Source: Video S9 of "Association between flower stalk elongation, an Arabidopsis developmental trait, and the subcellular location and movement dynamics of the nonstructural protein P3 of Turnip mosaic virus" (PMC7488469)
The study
The authors compare the P3 protein of two strains of Turnip mosaic virus, UK 1 and JPN 1, which affect Arabidopsis development differently. They express GFP-tagged P3 transiently in Nicotiana benthamiana leaves by agroinfiltration and follow it by confocal microscopy.

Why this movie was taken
It belongs to a test of the role of the actin cytoskeleton. Leaf discs expressing P3[JPN1]-GFP, 2 days after infiltration, were immersed in 1 µM latrunculin B, which disrupts actin filaments, for 10 min. Green is P3-GFP. The red signal is not identified for this file; it could be chlorophyll autofluorescence or the actin marker dsRFP-Talin, which the methods say was expressed in treated discs. Single panel, 20 frames, no printed clock; frame interval not stated. Scale bar 20 µm.

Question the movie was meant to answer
How do P3-GFP structures behave over time when actin filaments are disrupted?

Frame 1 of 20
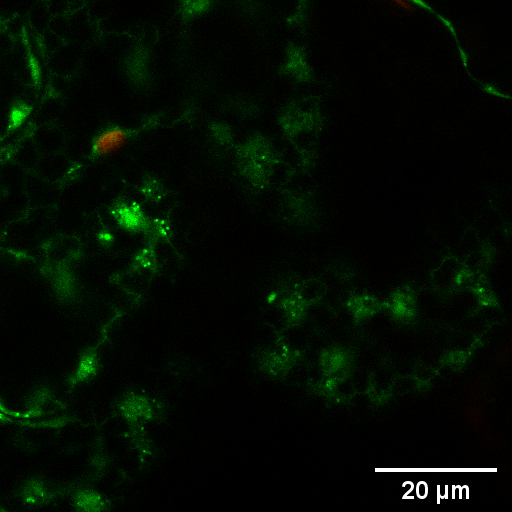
These are leaf cells of *Nicotiana benthamiana*, probably epidermal, making a viral membrane protein, P3[JPN1]-GFP, without the rest of the virus. In other work, potyviral P3 inserts into the endoplasmic reticulum (ER) and forms small bodies, often near Golgi and ER exit sites, that travel along actin. In plant cells, myosin XI motors walking on actin drive streaming, carry organelles and remodel the ER. Latrunculin B binds actin monomers, so filaments are lost as they turn over. The experiment asks whether P3 bodies still move, and whether the membranes holding them keep their form, without those tracks.

After the 10 min treatment, P3 occupies a thin, ER-like web of tubules in the cytoplasm, joined to broader islands several micrometres across. Many islands carry clusters of bright puncta, mostly under 1 µm, so P3 is concentrated there. The islands may be ER and cytoplasm that collapsed together as actin support failed, but without an untreated frame that remains a guess. The red body, about 5 µm long and wrapped in P3-labelled cytoplasm, looks like a chloroplast. No talin-like filaments are visible, so this movie does not independently confirm actin loss. Motility cannot be judged from one frame.

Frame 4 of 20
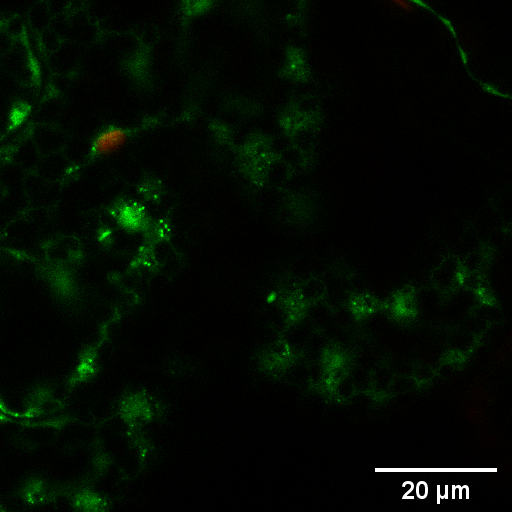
The P3 bodies are still moving, but only locally: they jostle within their own islands, and none can be followed from one island to another. Around the brightest island, puncta change spacing and regroup in small steps, typically 0.2–0.3 µm and rarely beyond 0.6 µm between frames, while the islands, the chloroplast and most of the tubule web keep their places. Bulk streaming would have carried them along together, so this pattern fits a cytoplasm without working actin–myosin transport. The remaining motion is probably thermal jitter of bodies tethered to, or caught in, ER membrane, though residual actin could contribute. With the frame interval unknown and no untreated cell, the loss of transport is not yet proven.

The compact P3 body beside that island is two-lobed at first and becomes a slanting bar about 2.3 µm long, probably a few clustered puncta rearranging or a flattened body turning, rather than new P3 accumulating. The ER-like tubules flex slightly and most keep their places, so the network does not break down over these frames.

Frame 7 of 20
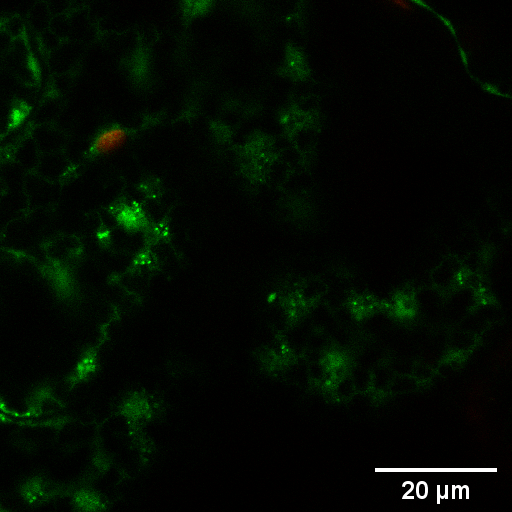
The P3 bodies keep shuffling in place and get nowhere. In the small island just below the brightest one, one upper and three lower puncta draw closer, the widest span of the group falling from about 2.9 to 2.1 µm, yet none leaves the island. Two of them overlap for a frame or two and then separate again, so they are not fusing. Steps are about 0.3 µm, and the larger ones tend to be followed by a step back, as expected for bodies jiggling on a short membrane tether. A motor walking on actin should instead give sustained runs, and none is visible, although a run that began and ended between frames would be missed.

The compact body beside the brightest island splits into two lobes, closes into a bar, then looks lobed again. That favours a small cluster of puncta over the single turning disc I offered earlier.

The thin P3-labelled strand leading to the lower island bends and kinks while the islands hold position. It is probably slack, lacking actomyosin tension, but thermal bending of ER tubules alone could look the same.

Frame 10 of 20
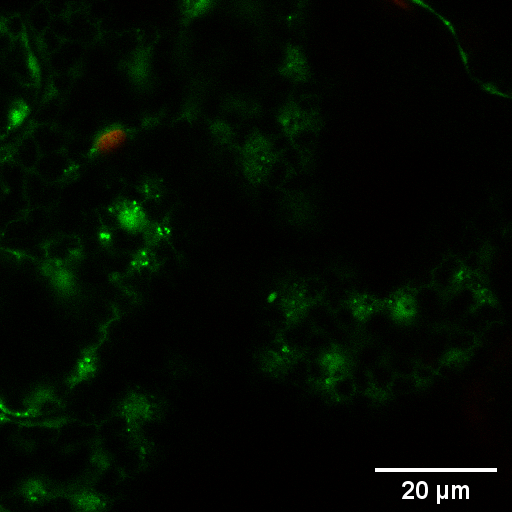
The P3 bodies remain confined, and the island below the brightest one loosens only a little after its gathering: its one upper and three lower puncta move from a span of about 2.1 µm to about 2.2–2.5 µm, with the right-hand two close together by the end. That reads as reversible jostling rather than progressive clustering. In the neighbouring island, a loose ring of puncta flattens into a short row of two pairs, yet the group stays together and in place.

The bodies probably share a patch of ER that holds them loosely. In other work, Golgi bodies in latrunculin-treated tobacco leaf cells become immobile while ER cisternae increase (PMC9585722), so these could be Golgi-associated P3 bodies stranded on enlarged ER; without a Golgi marker that is a guess. In the brightest island, several puncta sit around the edge of a diffuse P3 core, which may be a sheet or tangle of ER with bodies attached at its surface.

The compact body closes up and becomes lobed again, supporting a small cluster. The strand still kinks without shortening, so I see no sign of sustained pulling.

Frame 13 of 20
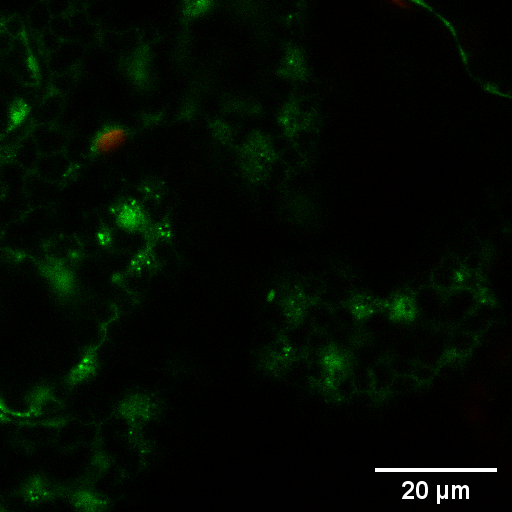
The P3 bodies keep trading places without travelling, although membrane links their islands. A P3-labelled bridge, probably ER and present since the first frames, still joins the island beside the brightest one to the island below it, yet no punctum can be followed across. A continuous membrane is therefore not enough to carry bodies between islands, as expected if long-range movement needs actin, though bodies could also be held at fixed sites on the ER.

Within the islands the reshuffling still reverses: the short row opens back into a ring of about four puncta, and the lower group widens slightly, to about 2.5 µm across. The compact body now resolves into at least three puncta, so it is best read as a cluster held close together without merging. An isolated oblong body at the edge of the neighbouring P3 network dims and swings toward upright while keeping its width near 0.9 µm, so it is probably a flattened or rod-like structure turning, partly out of focus. The chloroplast and most of the tubule web stay put.

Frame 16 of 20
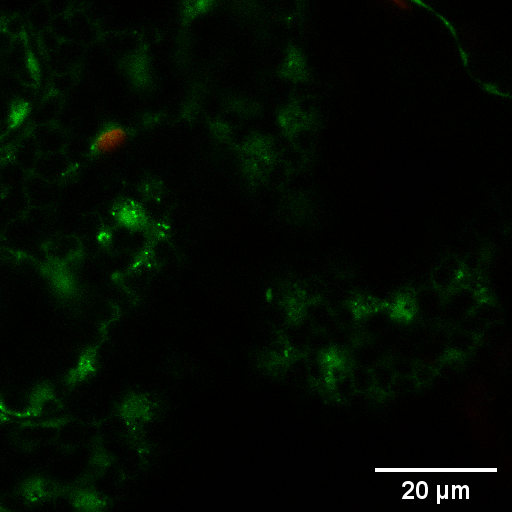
The P3 bodies still jostle without travelling, and the compact body beside the brightest island now shows how its puncta may be held together. P3 forms a ring about 2 µm across with an unlabelled centre, and it stays ring-like over several frames while its brightest part shifts around the rim. This refines my cluster reading: the puncta probably sit on a curved or ring-shaped membrane, perhaps ER wrapped around an unlabelled organelle or vesicle. Golgi bodies packed in a circle could look the same.

In the neighbouring island, puncta form an arc around a dark gap, then rearrange into a short row with one below. The group below it also partly lines up, yet neither leaves its patch. The island at the strand's end reshapes, leaving a dimmer lobe beside its brighter part, so the membrane remains deformable. The strand stays wavy and its ends hold position, again with no sign of sustained pulling. With no long runs here either, confinement remains the simplest reading.

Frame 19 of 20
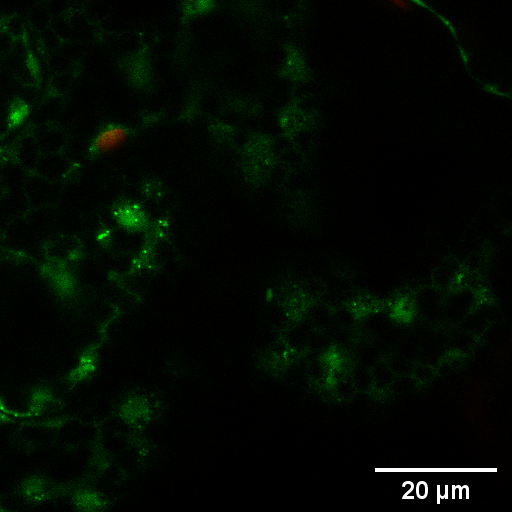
The P3 bodies end this interval as they began it, rearranging within their own islands but not travelling between them. The compact body breaks from a ring into four or five separate puncta, which still surround an unlabelled centre, and then closes into a slanting bar about 2.5 µm long. This argues against one continuous ring-shaped membrane and for separate bodies held together. In Arabidopsis, ER exit sites gather around a Golgi stack as a beaded ring about 1.5 µm across, and their capture and release do not need the cytoskeleton (PMC7322076); P3 on such sites could look like this, but a loose cluster on a small ER patch would too.

In the neighbouring island, puncta line up in a column and then regroup with one set apart. The group below keeps its one upper and three lower puncta, as in earlier frames, with a nearly constant span of about 2.5–2.7 µm, so some sites hold bodies more steadily than others. The chloroplast and islands stay put, and the tubule web persists.

Across the movie so far, then, P3 bodies keep local motion but show no sustained runs. That is consistent with loss of actin-based transport, but proving it needs an untreated cell and a visible actin marker.

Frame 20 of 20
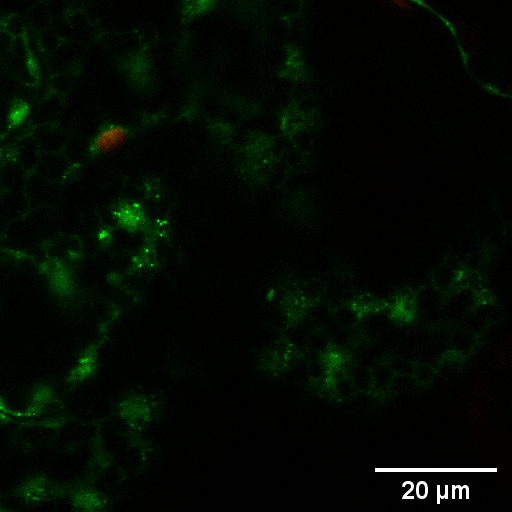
The P3 bodies make only small local shifts in this last step. The island beside the brightest one keeps three close puncta with one set apart, and the group below keeps one upper and three lower puncta. Because both patterns carry over between frames, these bodies probably did not make long runs that went unseen, which eases my earlier caveat for these groups. The compact body draws in from a slanting bar about 2.5 µm long to a rounder clump about 1.6 µm long, as a loosely tethered cluster would.

The strand toward the lower island still kinks without being pulled straight. A gap separates it from the tubule above, as it has since the first frame, so its upper end may be free or may continue outside the focal plane; either way the gap is not a late break.

The movie ends with P3 bodies confined but mobile on a largely persistent membrane network. Lost actin transport probably explains this, but no untreated cell is shown.

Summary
*N. benthamiana* leaf cells, probably epidermal, place P3[JPN1]-GFP in an ER-like membrane web, in broader islands and in small puncta. In other work, myosin motors on actin drive the streaming that carries such bodies, and latrunculin B stops Golgi movement and leaves a relatively static ER with larger cisternae (PMC4033215). The frame interval is unknown, so timing is by frame.

In frame 1, P3 puncta already cluster in islands several micrometres wide. From frames 1 to 20, the islands and chloroplast hold position while puncta take steps of about 0.3 µm and stay within 3 µm of where they were first followed. The group below the brightest island has four main puncta, one upper and three lower from frame 3 on; its span shrinks from about 2.9 µm (frame 4) to 2.1 µm (frame 7), then widens to about 2.8 µm by frame 20. The compact body beside that island looks lobed, ring-like (frames 12–16), then clumped (frame 20), so it is probably a loose cluster. The web largely persists, though mean signal falls by about a fifth, probably through bleaching. Local motion without travel fits thermal jitter of tethered bodies, possibly with residual actin activity.

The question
With latrunculin B present, P3-GFP structures stay mobile locally but make no sustained runs, and no punctum can be followed from one island to another. Among about 70 puncta followed for at least eight frames, none moves more than 3 µm, and larger steps tend to be followed by a step back. In another movie of the same study, whose treatment is not known to me, the same tracking finds P3 puncta running up to about 10 µm, some along straight strands; frame intervals are unknown, so speeds cannot be compared.

The movie answers the question partly. It describes P3 behaviour during treatment, but cannot show that actin loss caused it: there is no identified untreated cell, no visible actin filaments, and the file's match to its caption is uncertain. Confinement by ER tethers or a poorly streaming cell could look similar; a further movie of the study, treatment also unknown, has nearly still P3 bodies.

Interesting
1. Puncta group together without visibly merging, and the compact body forms a ring about 2 µm across (frames 12–16) that breaks into separate puncta around an unlabelled centre (frame 18). In Arabidopsis, ER exit sites form beaded rings of about 1.5 µm around Golgi stacks (PMC7322076), so P3 may sit on such sites. Confidence is moderate for a cluster, low for its identity. Golgi and ER exit-site markers, with faster volume imaging, would test this.

2. In the brightest island, puncta sit on and around a diffuse P3 core throughout the movie. The core may be an ER sheet or tangle from which P3 is concentrated into bodies. Confidence is low, because out-of-focus membrane could also look diffuse. An ER lumen marker and photobleaching of the core would show whether P3 exchanges with the puncta.

3. An isolated oblong body beside the neighbouring P3 network swings from about 40° off upright to nearly upright by frames 15–20, moving less than 1 µm. Its width stays near 0.9 µm while its length goes from about 1.5 to 1.8 µm and its brightness halves, more than bleaching explains, so it may be a flattened structure pivoting on a tether and partly leaving focus. I am fairly sure of the turn, not of the cause. Volume imaging with Golgi and ER markers, with and without latrunculin, would test it.

